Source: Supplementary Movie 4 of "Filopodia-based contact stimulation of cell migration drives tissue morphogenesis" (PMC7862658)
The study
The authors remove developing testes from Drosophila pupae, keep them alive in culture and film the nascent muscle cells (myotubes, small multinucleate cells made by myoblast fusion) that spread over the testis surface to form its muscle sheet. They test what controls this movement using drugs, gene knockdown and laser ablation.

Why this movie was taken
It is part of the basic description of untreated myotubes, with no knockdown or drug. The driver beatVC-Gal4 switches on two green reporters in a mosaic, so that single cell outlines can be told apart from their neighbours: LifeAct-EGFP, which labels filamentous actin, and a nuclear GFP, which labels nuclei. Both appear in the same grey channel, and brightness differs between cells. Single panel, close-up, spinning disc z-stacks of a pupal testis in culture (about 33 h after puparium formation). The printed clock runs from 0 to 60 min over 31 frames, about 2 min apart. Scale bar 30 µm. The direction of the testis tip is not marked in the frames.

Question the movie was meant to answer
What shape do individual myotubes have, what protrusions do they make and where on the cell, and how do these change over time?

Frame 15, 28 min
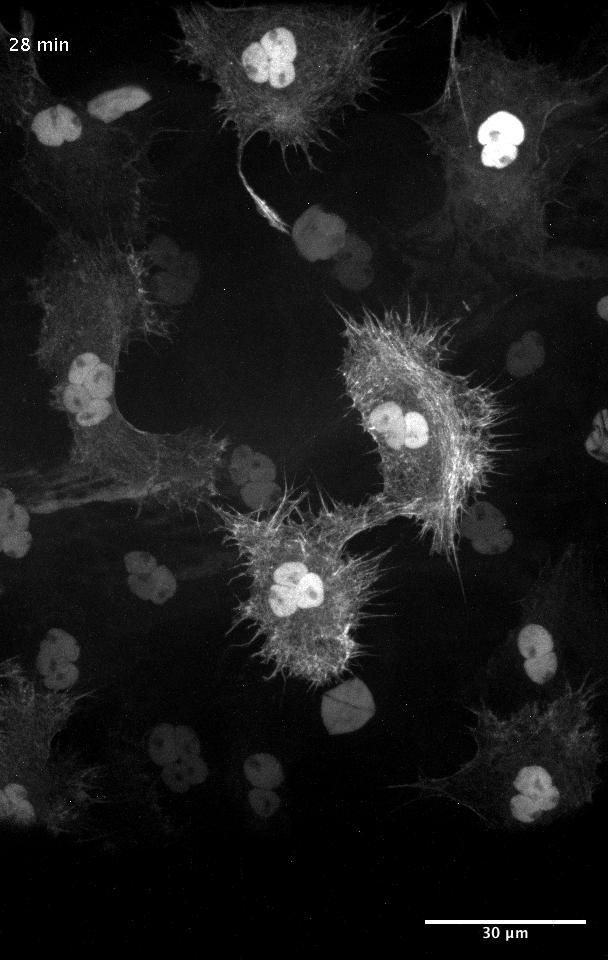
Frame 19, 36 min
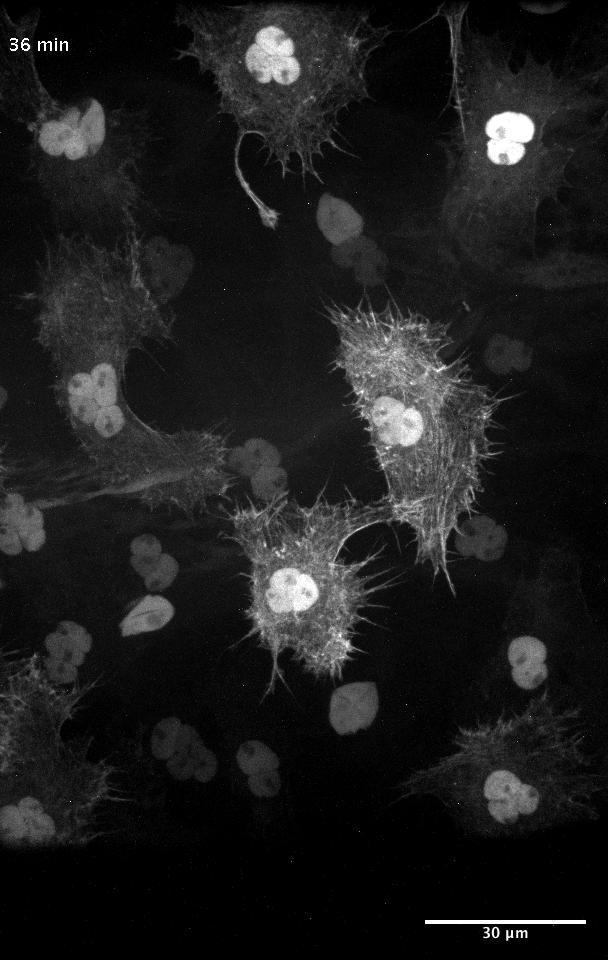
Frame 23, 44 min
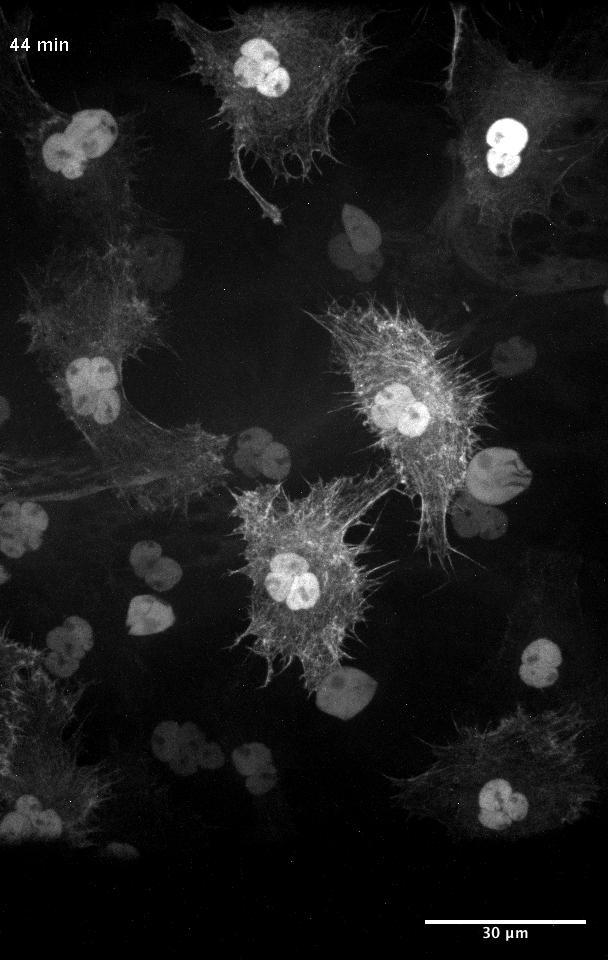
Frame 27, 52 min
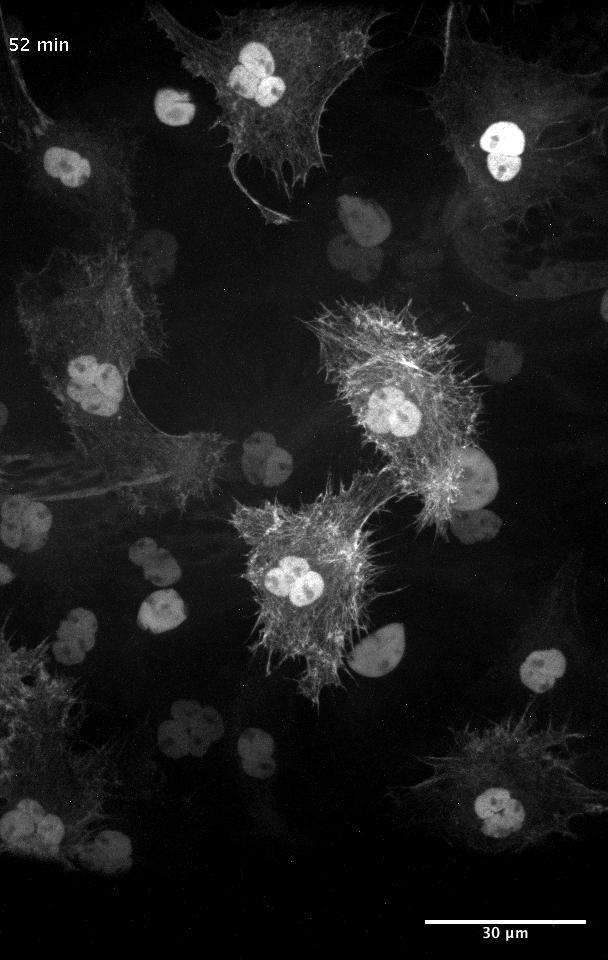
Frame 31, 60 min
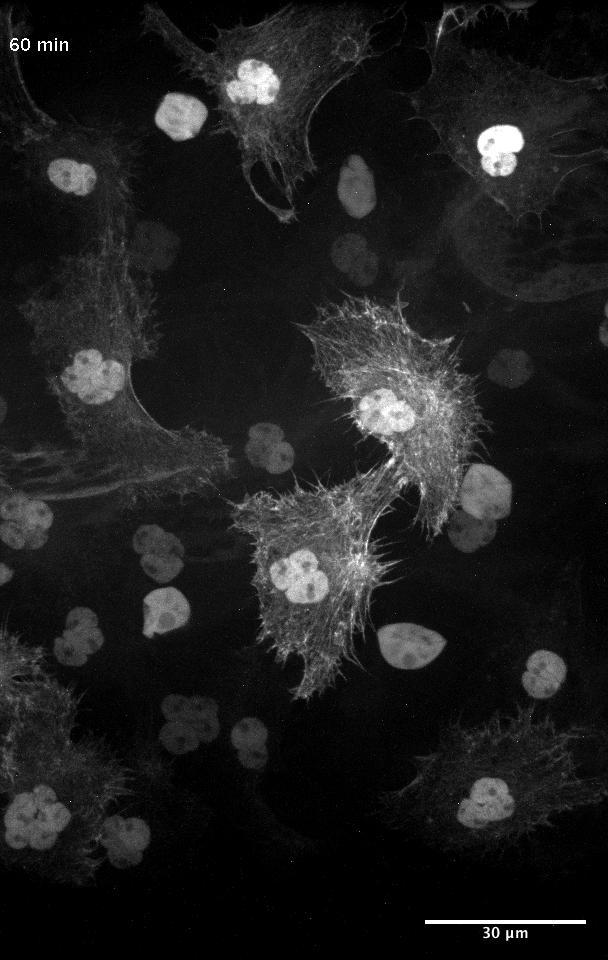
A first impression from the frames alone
Filopodia frame an opening that then fills, leaving a continuous edge. Seen: filopodia of the lower cell border a gap that is small by 44 min, smaller at 48 min and gone by 50 min, with bright LifeAct at its rim. Inference: filopodia act as scaffolds between which cytoplasm fills in, so a cell could advance without a broad lamellipodium. Branched actin may do the filling. Simple lateral merging of filopodia is an alternative.

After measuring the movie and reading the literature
Cell body fills a notch beside a filopodium
In one tracked case, a small dark pocket fenced in by a finger-like protrusion at the edge of a fly muscle cell closed over about 8 minutes, mainly because the cell edge moved up to the protrusion; cultured cells lacking broad lamellipodia are already known to advance this way.

The decisive tests could not be run: there is no membrane marker, no fast imaging, and the drug and knockdown movies opened are too coarse. Cause and mechanism are therefore untested.

What is seen is one event in one cell. Testis myotubes crawl without broad lamellipodia, so how the body catches up with its filopodia is a fair question. A curved filopodium and the concave bridge rim enclose a dark pocket of 12.8 square micrometres at 44 min, which falls to 10.6, 4.8 and 1.15 at 46, 48 and 50 min and is not found at 52 min. A slit therefore survives at 50 min. Fluorescence inside the original outline rises sixfold while the neighbouring cell body dims slightly, and frame drift is about a pixel.

Along one row the cell edge moves about 3.8 micrometres towards a filopodium that stays nearly still, favouring advance of the body. Against that, a cross-strand shuts the outer side first and the last sliver looks like merging, and part of the gain is lost at 58 min. The closure is mixed.

Do filopodia matter? In two cells, space flanked by filopodia became cell body within 2 min in 18.9% of pixels, against 6.3% for unflanked space, in 4 of 4 edge regions. Reversing time weakens but does not abolish the contrast (15.6% against 9.7%). Forward exceeds backward in 11 of 12 settings with intervals excluding zero. In Movie 3 only 4 of 6 do, though one pocket there also shrinks over five frames and vanishes. These are associations; filopodia also mark active edge. One filopodium-bounded window opened out instead of filling, so framing alone is not enough. Tension straightening a concave edge remains a serious rival, as the most concave bins hold few unflanked pixels.

The source paper proposes that bundles push the membrane, but the text, Figs 1, 2 and 8 and the supplement that I read do not describe filling between filopodia. It is known elsewhere: Rac-deficient fibroblasts spread by filopodia followed by cytoplasmic veils between them, and in Arp3-depleted fibroblasts filopodia serve as tracks for cytoplasm, which argues against a general need for Arp2/3. What is left as new is the setting: a normal myotube on its own tissue. My verdict is a real event, a partly supported reading, and a modest new example of a known kind.

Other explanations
1. Zippering or merging of filopodia and rim as main cause, about 20%. For: cross-strand at 44-46 min, slit at 50 min, filopodia rearranging in the Movie 3 closure. Against: the shaft hardly moves while the body edge does. It probably contributes at the end.
2. Straightening of a concave edge by cortical tension or bridge reshaping, about 20%. For: concave spots fill more often in general, the bright rim is continuous with the bridge edge, the edge is concave again at 58 min. Against: at +2 min flanked space fills more often in 5 of 5 concavity bins, but the two most concave bins hold only 267 and 13 unflanked pixels, and the backward control shows the same ordering in the three most concave bins.
3. Thin sheet already present and only becoming bright, about 4%. Eroded pocket 17.5-18.5 against background 12-16; the excess may be blur, but an actin-poor sheet needs a membrane marker to exclude.
4. Display, focus, drift or compression artefact, about 1%.

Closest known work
Nearest: PMC3817791 (opened). Rac-deficient fibroblasts spread by 'the extension of filopodia followed by the advancement of cytoplasmic veils between them'; filopodia act as struts, and sequestering Arp2/3 did not change spreading dynamics. Same: filopodia first, cytoplasm between, no lamellipodium. Left as new: only that it is seen in a wild-type myotube on its own tissue.
PMC7882613 (opened): in Arp3-depleted fibroblasts long filopodia 'served as tracks for the advancement of cytoplasm in between them'. Same geometry; argues that branched actin is not required for the filling in those cells.
PMC7862658 (source, opened): filopodia-based migration in the same cells; filling not described in the parts read.
PMC4776100 (opened in part): filopodia-driven platelet spreading; only abstract and introduction returned.
PMC5769643 (search result only): earlier paper on these myotubes, not opened.

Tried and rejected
Counting fates of all enclosed pockets automatically: too many unstable holes from thresholding and overlapping dim cells, so no closure rate is claimed. A second opening, at the top of the lower cell, 18.7 -> 8.2 -> 3.5 um2 (f13-15), is only weak support: filopodia there swing and rearrange and a smaller hole is still visible at f17. The window between the two cells (about f4-f13, enclosed area roughly 40-54 um2 at several frames) opened out instead of filling. The lower cell's left edge is net retracting, so forward filling is low there (8.1% flanked v 4.4%), and backward filling is higher (28.4% v 19.5%). Tests of Arp2/3 or formin dependence: the overview movies cannot resolve these notches. The Movie 3 scale bar search failed, so its sizes stay in pixels.

